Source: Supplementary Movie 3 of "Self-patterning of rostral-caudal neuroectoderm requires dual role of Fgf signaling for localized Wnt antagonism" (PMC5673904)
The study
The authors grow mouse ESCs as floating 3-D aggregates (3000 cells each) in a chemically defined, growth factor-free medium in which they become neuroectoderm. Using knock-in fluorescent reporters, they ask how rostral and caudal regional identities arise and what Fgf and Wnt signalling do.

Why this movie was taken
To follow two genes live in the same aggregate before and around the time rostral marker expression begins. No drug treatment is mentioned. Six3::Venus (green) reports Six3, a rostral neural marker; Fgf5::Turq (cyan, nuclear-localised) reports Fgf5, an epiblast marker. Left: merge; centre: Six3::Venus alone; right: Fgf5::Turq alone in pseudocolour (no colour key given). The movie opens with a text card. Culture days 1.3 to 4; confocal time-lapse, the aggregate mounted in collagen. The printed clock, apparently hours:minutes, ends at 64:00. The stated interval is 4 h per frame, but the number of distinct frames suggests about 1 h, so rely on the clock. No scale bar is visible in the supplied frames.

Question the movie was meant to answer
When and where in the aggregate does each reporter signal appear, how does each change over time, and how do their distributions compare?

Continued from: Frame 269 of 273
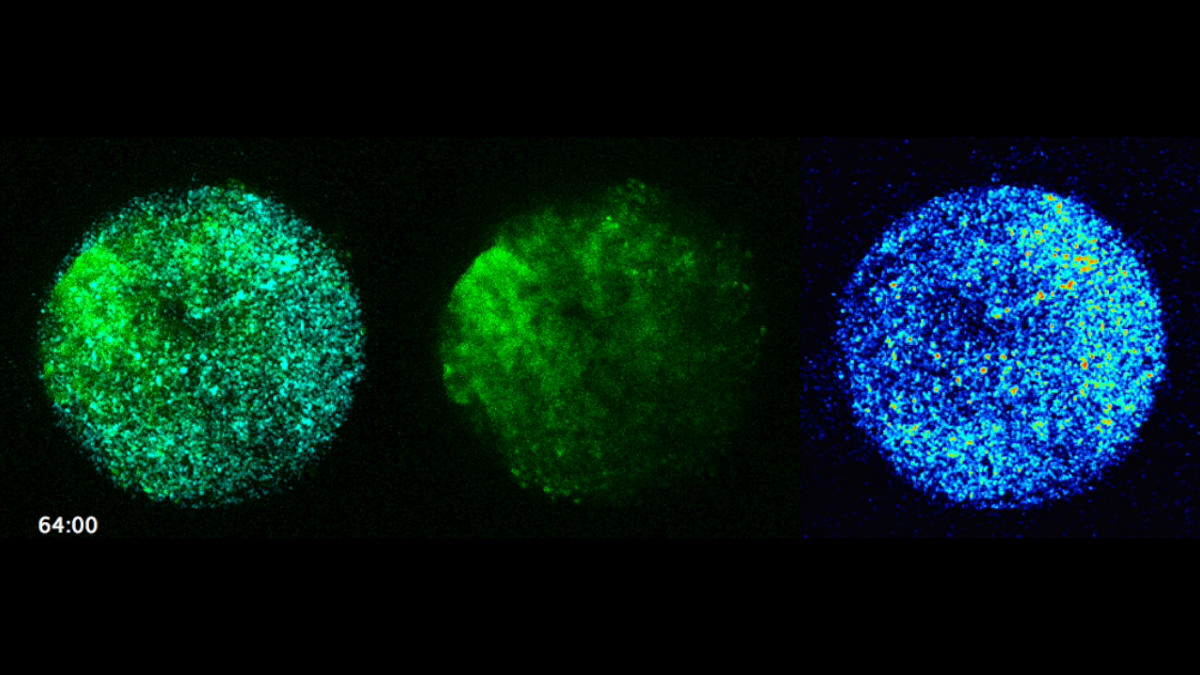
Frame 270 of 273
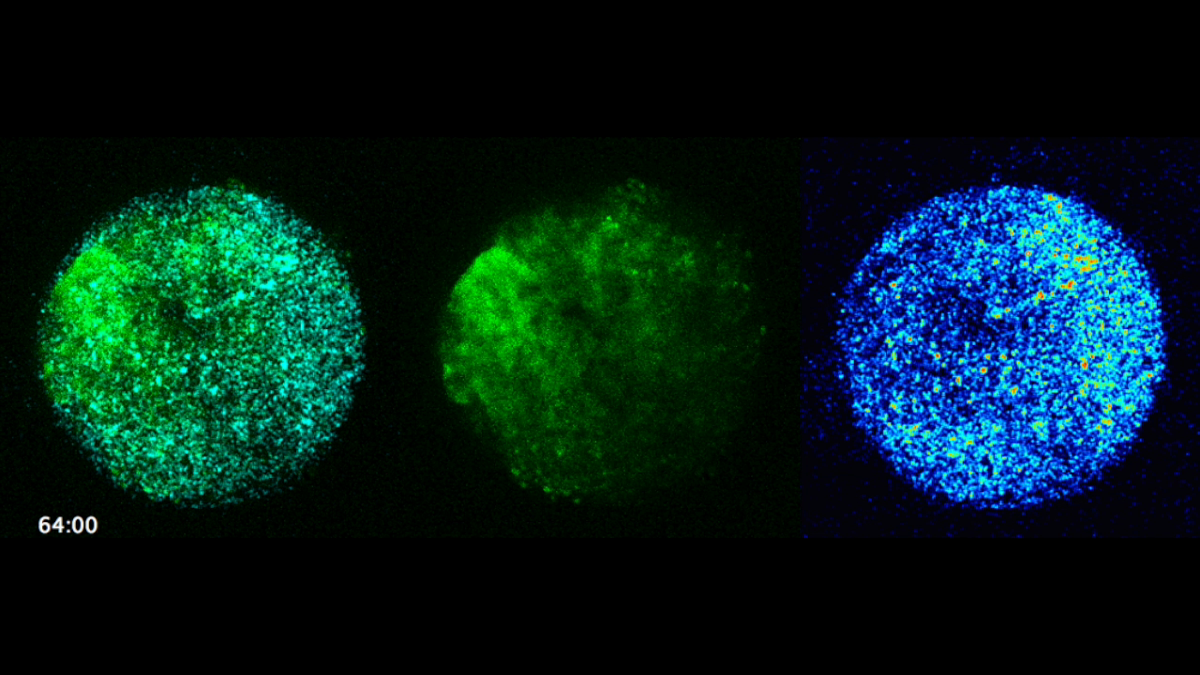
The aggregate has not advanced: the clock still reads 64:00 and both reporter patterns are the same, so the cells' day 4 state is simply held, and the faint change in background texture is compression rather than a change in Six3 or Fgf5 expression.

The held image does show that the Fgf5-high flank is not free of Six3::Venus. Diffuse signal there is about a quarter to a third of that in the Six3 domain and had been rising since about 48:00, well above the level before Six3 began. This would fit cells that are delayed rather than barred from rostral fate, although some of it may be out-of-focus light from the brighter side. A few small bright spots also sit at the outer edge, one of which has persisted near the same place since about 52:00. These could be single cells with Six3 on, or autofluorescent dying cells at the surface; similar spots lie elsewhere on the rim, so they are not special to this flank.

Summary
Mouse ESCs without added growth factors appear to pass through an epiblast-like state before part of the aggregate turns on a rostral neural gene. At 00:00 (day 1.3), Six3::Venus was undetectable and the Fgf5::Turq channel held only weak, scattered specks. Fgf5::Turq then rose about fourfold through most of the ball by 24:00 (about day 2.3), probably driven by the cells' own signals, including Fgf–Erk, and epiblast regulators such as Otx2, as other ESC work suggests [PMC5399622; PMC3958526; PMC4818510]. One flank led from about 16:00 and was clearly brightest by 32:00–36:00; the whole ball peaked around 48:00. A compact Six3::Venus cluster appeared at the rim by 36:00, away from that flank, and later faded into separate spots. The main Six3 domain emerged within the leading flank, clear by 44:00, and strengthened through 64:00, while Fgf5::Turq there fell by about 60%. By 64:00 (day 4) the aggregate was polarised: Six3::Venus was strongest on one flank and Fgf5::Turq on the other. Uneven exit from the epiblast-like state probably explains this; the cause of the asymmetry was not tested.

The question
The movie answers this clearly for the order of the reporters and partly for their distributions. Fgf5::Turq rises first and widely, from the day 1.3 baseline (frames 119–179) to 24:00 (frame 192), with Six3::Venus still undetectable. Between frames 192 and 212, the main Six3 domain appears within the Fgf5-rich flank, so the reporters first overlap; the earlier rim cluster lies where Fgf5::Turq is only average. Fgf5::Turq later falls in the Six3 domain and the centre but not on the opposite flank, so the maps change from positively to negatively related by 64:00 (frames 212–270). They stay only partly complementary: Fgf5::Turq persists inside the Six3 domain, and the Fgf5-high flank carries about a quarter to a third of the Six3 domain's signal. The clock advances 4 h per distinct image, so onsets are known only to within 4 h. Individual cells are not resolved, reporters lag transcription, and this is one aggregate, so single-cell co-expression and reproducibility remain open.

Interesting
The flank leading in Fgf5::Turq becomes the main Six3 domain, and its lead is visible about a day before Six3. Early Fgf5-high cells may mature first, or cells may move into that flank. High Fgf5 alone does not predict the outcome, since another region nearly as bright at 48:00 lagged in Six3. The spatial order is fairly sure; descent is not, and uneven imaging could contribute to the early bias. Sparse nuclear labelling and tracking, across many aggregates, would test it.

The Fgf5-high flank may be delayed or heading elsewhere. Its Six3::Venus was rising, which favours delay, but some could be out-of-focus light. In companion movies of other aggregates, the Six3 region later faces an Irx3::Tomato caudal region, and a Rax::GFP rostral region faces cells with Wnt reporter activity, which favours a caudal alternative. Neither shows the fate of this flank. Longer imaging with Fgf5 and Irx3 reporters together would decide.

The labelled ball widens only about a third between 00:00 and 64:00, roughly 2.4-fold in volume if spherical. A companion aggregate outlined by transmitted light widens by about a quarter over the same span, so modest growth is probably real rather than a result of dim early edges. Death, smaller cells or confinement may limit it. Cell counts, caspase staining and floating controls would help.

